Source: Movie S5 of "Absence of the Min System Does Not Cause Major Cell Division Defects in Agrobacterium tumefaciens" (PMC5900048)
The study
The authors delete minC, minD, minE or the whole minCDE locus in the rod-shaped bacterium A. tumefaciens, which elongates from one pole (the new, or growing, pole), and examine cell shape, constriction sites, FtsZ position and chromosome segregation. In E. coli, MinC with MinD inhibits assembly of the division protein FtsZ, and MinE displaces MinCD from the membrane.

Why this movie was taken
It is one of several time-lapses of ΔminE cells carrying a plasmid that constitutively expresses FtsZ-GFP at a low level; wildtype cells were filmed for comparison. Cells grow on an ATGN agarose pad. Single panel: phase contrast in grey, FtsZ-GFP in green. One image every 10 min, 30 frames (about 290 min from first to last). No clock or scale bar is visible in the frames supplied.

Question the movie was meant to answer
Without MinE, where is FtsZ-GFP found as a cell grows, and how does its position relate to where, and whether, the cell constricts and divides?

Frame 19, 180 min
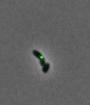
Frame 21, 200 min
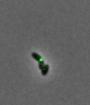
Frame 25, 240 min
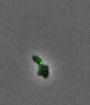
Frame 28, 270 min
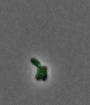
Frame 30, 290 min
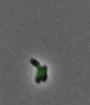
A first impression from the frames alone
The brighter, longer-lived FtsZ assembly is the one that does not visibly divide. Seen: the first site has a clear FtsZ-GFP band only at about 150-160 min, and the lobe swings away by 170 min. The second site holds a far brighter compact focus from 180 to 230 min, yet by 290 min shows a neck and no gap. In this lineage, more FtsZ and longer occupancy do not go with completion. Inference: FtsZ amount may not limit the second site. A downstream step could, such as divisome partners used up by the first division, unsegregated DNA in the way, or residual MinCD stopping ring maturation. A very bright focus may then mark a stuck ring. Alternatively, the focus is bright because an already narrow ring projects as a point.

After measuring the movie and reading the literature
Two division rings, one succeeds, one fails
In one bacterium lacking MinE two division rings form; the dimmer one splits the cell first and the brighter one is not seen to split it within the movie, an outcome the authors already show, while rings of similar brightness in their other movies do divide.

What cannot be run comes first. Whether the upper site sealed needs a membrane dye or bleaching, and why it might fail needs DNA and divisome labels; none exist in these files. The phase test that could stand in fails its control: an S4 neck the authors outline as divided also looks dark and joined.

What is seen is real, in one cell. Two FtsZ sites form. The lower one is clear at 150-160 min and its lobe swings away by 170 min. The upper one is a compact bright focus at 180-230 min, fades at 240 min, and shows no gap by 290 min. Tracked identically, the upper site is brighter, 807 against 410 by local contrast and 275 against 33 by light above background, and lit for about 80 against 20-30 min. One correction: it is already marked at frame 17, before the first division is seen, and Fig 5C '110' shows it earlier.

The suggestion that such a focus marks a stuck ring is not established. Of four mutant rings scored as divided in S2-S4, three are at least as bright by local contrast, but only one by light above background; so the sister movies do not show that this ring is unusually bright, nor do they clear it. In the two cells with two rings, the brighter goes first in one (S4) and not in the other (S5). Long occupancy also occurs before division: at least 60 min in S3 and perhaps 85 min at a wildtype site. The authors chose the movies by outcome, so no rate follows.

My preferred account is an ordinary late-constriction focus. The paper describes a discrete focus in late predivisional wildtype cells. The upper signal rises from 107 to 574 while the lower falls from 236 to 99, which fits FtsZ moving between rings, but transfer is inferred from a single step in a single cell. FtsZ then leaves the upper neck 40-50 min before the end, so the ring is not held indefinitely. The neck's apparent rewidening could be regression, but the same measure fails on the S4 control.

The outcome is in the source paper: the S5 caption says one failed and one successful division, the text says one or both rings divide, and the last Fig 5C panel draws one joined outline. It also raises unproductive constrictions. Nearest outside work that I opened is B. subtilis minD, where several rings compete and complete slowly; rings lost without late division proteins are also known. What is left as new is a brightness and dwell comparison in one cell. I score it low.

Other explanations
1. The upper site sealed and the daughters stayed end to end. For: FtsZ leaves at frames 25-26 as after completion; the S4 lower neck, outlined as divided, also looks dark and joined at frames 22-30. Against: caption says one failed division; Fig 5C '260' draws one outline. About 35%.
2. A bright ring stalled by a later step (divisome supply, DNA, residual MinCD). For: about 80 min of FtsZ and no separation. Against: FtsZ disperses about 40-50 min before the end; long occupancy also precedes division (S3 at least 60 min; wildtype second site about 85 min, a check, the latter possibly including light from neighbours). No DNA or divisome label here; FtsZ rings do form over DNA in both strains (Fig 6). About 25%.
3. Focus, exposure or compression makes the contrast. Against: six consecutive bright frames, null site dark, constant background, no saturation. About 5%.
4. Condensate rather than ring: not testable; about 5%.

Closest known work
PMC5900048 (source, opened): same cell, two rings, one failed. Left as new: only the number that the failed site is brighter and lit longer, in one cell.
PMC7078482 (opened, passages): B. subtilis minD mutant keeps several Z-rings that compete for FtsZ, with 2-3 fold longer maturation and cytokinetic periods. Same: multiple rings, slow completion without Min. Differs: species, gene, polar rings persist.
PMC5108771 (opened, passages): B. subtilis depleted of late division proteins forms Z-rings that later disassemble. Same: ring lost without division. Differs: depletion; no late protein is tested here.
PMC4388696 (opened, passages): E. coli matP deletion, mislocalised FtsZ-ring but faster constriction; ring state and constriction speed are not simply linked.
PMC13170164 (opened, passages): A. tumefaciens polar FtsZ foci as condensates; not foci at constricted necks.
PMC5760450, PMC9426451: abstracts only (FzlA and constriction rate; FtsN triggers constriction after a lag).

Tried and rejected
Neck gap or width as a test of sealing: fails its control, the S4 lower site outlined as divided, which looks dark and joined. Lobe growth as a test of sealing: the S5 upper lobe hardly grows, but nor does the S4 lower cell after its division (67.8 to 69.8 px, frames 22-30). Unmasked light above background: can include halo, replaced by a check. My first claim that the contrast was only 'two-fold at best' is withdrawn: masked, it is about 8-fold by one measure. My first claim that brighter rings elsewhere divide held by top-hat (3 of 4) but not by light above background (1 of 4). Lower-threshold late hits (S2 frames 18-22, S5 27 and 30, wildtype) may be phase light between cells. Not possible here: membrane, bleaching, DNA or divisome tests.

